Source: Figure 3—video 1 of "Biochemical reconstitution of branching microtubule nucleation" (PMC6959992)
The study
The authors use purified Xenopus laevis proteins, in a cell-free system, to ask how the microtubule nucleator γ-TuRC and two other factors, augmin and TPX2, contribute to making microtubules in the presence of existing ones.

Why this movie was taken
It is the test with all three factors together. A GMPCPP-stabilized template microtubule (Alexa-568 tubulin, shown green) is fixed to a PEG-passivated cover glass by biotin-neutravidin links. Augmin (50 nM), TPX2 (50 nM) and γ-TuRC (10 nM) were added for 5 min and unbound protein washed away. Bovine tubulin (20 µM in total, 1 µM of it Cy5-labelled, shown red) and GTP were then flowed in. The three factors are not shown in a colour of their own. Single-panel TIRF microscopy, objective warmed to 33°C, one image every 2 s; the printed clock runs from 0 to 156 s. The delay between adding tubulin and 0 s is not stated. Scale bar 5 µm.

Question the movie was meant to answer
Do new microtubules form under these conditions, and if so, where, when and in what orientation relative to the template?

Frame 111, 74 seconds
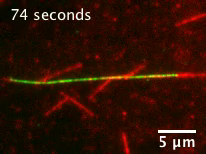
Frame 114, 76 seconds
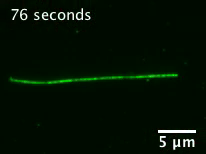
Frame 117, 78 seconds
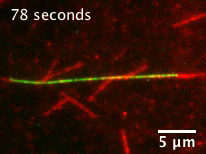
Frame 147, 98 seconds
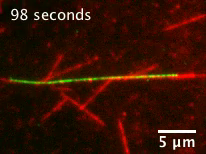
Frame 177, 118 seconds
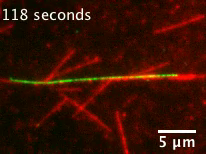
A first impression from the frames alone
A sharp front in the bright bundle nearly stalls for about 50 s while the bundle thickens, then advances and bends. Seen: about 1.4 µm of bright polymer appears within 4 s at 66 s, more than growth at about 4 µm/min could add. Rough estimates put its front near 2.2 µm from the template end at 78 s and only about 2.4-2.5 µm at 128 s, although daughters grew about 4 µm/min. Meanwhile the segment brightens, widens and extends back below the last micrometre or so of template, and a thin older extension continues beyond it. At 110 s it briefly looks shorter and dimmer. By 150 s it reaches the field edge and later bends. The notes describe an advancing second microtubule but not this plateau. Inference: the front could be a slow minus end of a captured antiparallel microtubule, the limit of TPX2 crosslinking, or the point where microtubules leave the TIRF field. Lateral swinging and the 110 s dimming favour the last, but do not explain the thickening.

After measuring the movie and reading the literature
Bundle's stalled front probably reflects overlapping microtubules
In one bundle in one movie, a bright front that seems to pause and then advance is probably two overlapping microtubule ends, one nearly still and one growing past it, and not one end that stalls and is released.

The plateau is real, as one event in one bundle. After excluding the 76 s image, which lacks red, an extra polymer about as bright as the older extension appears at 66 s, already about 1.5 µm long, and reaches about 2.3 µm by 74-78 s. Its far edge creeps at 0.44 ± 0.05 µm/min from 74 to 128 s (0.6-0.7 by another method), while free tips grow at about 2.5-4.2 µm/min. A two-slope fit puts the change at 134-138 s, from about 0.7 to 3.6-5.0 µm/min.

What went against my reading comes first. Lower rows tracked without subtraction show only a still edge near x=194 until 126 s. Tracks along the template from the left are slow and halting, so I withdraw my claim that one microtubule can be followed from there into the bundle.

Three results still favour overlap. After the 84-100 s profile is subtracted, the polymer added on the lower side has a front moving at 3.5 ± 0.3 µm/min from 104 to 146 s, and the same tracker gives 3.5 ± 0.1 on a visible control branch. That track jumps from x=188 to 196, so its speed is uncertain. Column-by-column arrival gives the same order: x=184 at 108 s, 188 at 116 s, 194 at 120 s, 200 at 144 s. Finally, in the 108-110 s dimming, the upper rows dim while the lower rows stay bright up to about x=185: the upper polymer seems to swing away and expose a shorter lower one. I put about 0.65 on a nearly still end being passed by another front, and about 0.15 on a single end that stalls and is released.

Why the upper end is slow is untested. Leaving the evanescent field fits the sudden appearance and wobble, but the edge is as sharp as ordinary tips. A minus end fits the speed: 7.0 nm/s for seed minus ends in PMC7280788; but no partner plus end was convincingly found. A paused plus end is possible. TPX2 was not imaged.

The paper does not report this. Figure 3B's top row appears to crop out the region; its bottom row shows a bright bundle at another template without kinetics. Supplement 3 counts about 37 non-branched microtubules per field, so landings are plausible. Neither of 2 extract movies showed the plateau. The ingredients are known. What remains is a caution: a bundle's front may not report one end's growth.

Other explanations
Whole-account rivals:
- One end stalls, then is released while the bundle thickens, about 0.15. For: the lower-row trackers without subtraction see one still edge near 194 until 126 s. Against: the dip exposes a second, shorter end; the subtracted front moves before the advance.
- Limit of TPX2 crosslinking or zippering, about 0.1. Against: the polymer leaves and returns within about 4 s. TPX2 was not imaged.
- Compression or display artefact alone, about 0.07. Right-hand edges do not follow 8- or 16-px borders. LEFT edges at x=176 and 168 do, and should not be read as ends.
- Saturation, below 0.05: only 3-9 saturated extension pixels up to 110 s.

Cause of the slow end of (2), given the main account; none tested:
- Plus end leaving the evanescent field, about 0.4. For: appears already elongated, wobbles, vanishes for two images. Against: edge as sharp as ordinary tips, where a shallow tilt should fade (inference).
- Minus end of an antiparallel microtubule, about 0.3. For: 0.44 µm/min is close to 7.0 nm/s (0.42 µm/min) for seed minus ends in PMC7280788. Against: the template's presumed minus end here extends at about 0.8 µm/min (rough, near the field edge); no convincing leftward plus end.
- Paused or slow plus end, about 0.3. Not excluded.

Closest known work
Nearest: PMC7280788 (passages opened). Human γTuRC in TIRF at 33°C: rare microtubules grew out of the TIRF field and later aligned with the surface; solution-formed ones appeared suddenly already elongated; seed plus ends grew at 26.8 nm/s, minus ends at 7.0 nm/s. Same: sudden appearance and a similar slow speed. Left as new: only that, in one template bundle, such ends add up to an apparent pause and surge.
PMC6959992 (source, opened): microtubules growing over one another and solution microtubules contacting the template; no plateau.
PMC6959987 (passages opened): branching and bundling with Drosophila augmin and γ-TuRC; no front kinetics in the passages returned.
PMC6959270 and PMC10945504, passages opened: TPX2 condensation; end growth rates. No bundle front in the passages returned.

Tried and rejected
- My earlier claim of one microtubule growing steadily from x=150 at 22 s to x=203 at 150 s (hand-assembled, 3.3 µm/min): withdrawn as unsupported; the left-side tracks give 1.9 ± 0.1, 0.18 ± 0.13 (14-56 s) and 1.5 ± 0.2 (56-90 s) µm/min.
- Single-edge automatic fit of the lower rows: 2.4 ± 0.3 µm/min for 104-148 s, 0.75 ± 1.1 for 98-124 s; it jumps between two edges.
- Fixed bright patch at the plateau: no lasting downward step at x=194 before 66 s.
- Backward extension as a leftward-growing tip: left edges fall on 8-px block borders and x=169-175 barely changes in the dip.
- Flat front in the 'upper steep' kymograph as a second plateau: the line crosses another daughter; not counted.
- First tip-fitting routine failed on daughters and was replaced.
- Bend at 146-156 s: too near the edge, with another microtubule nearby.

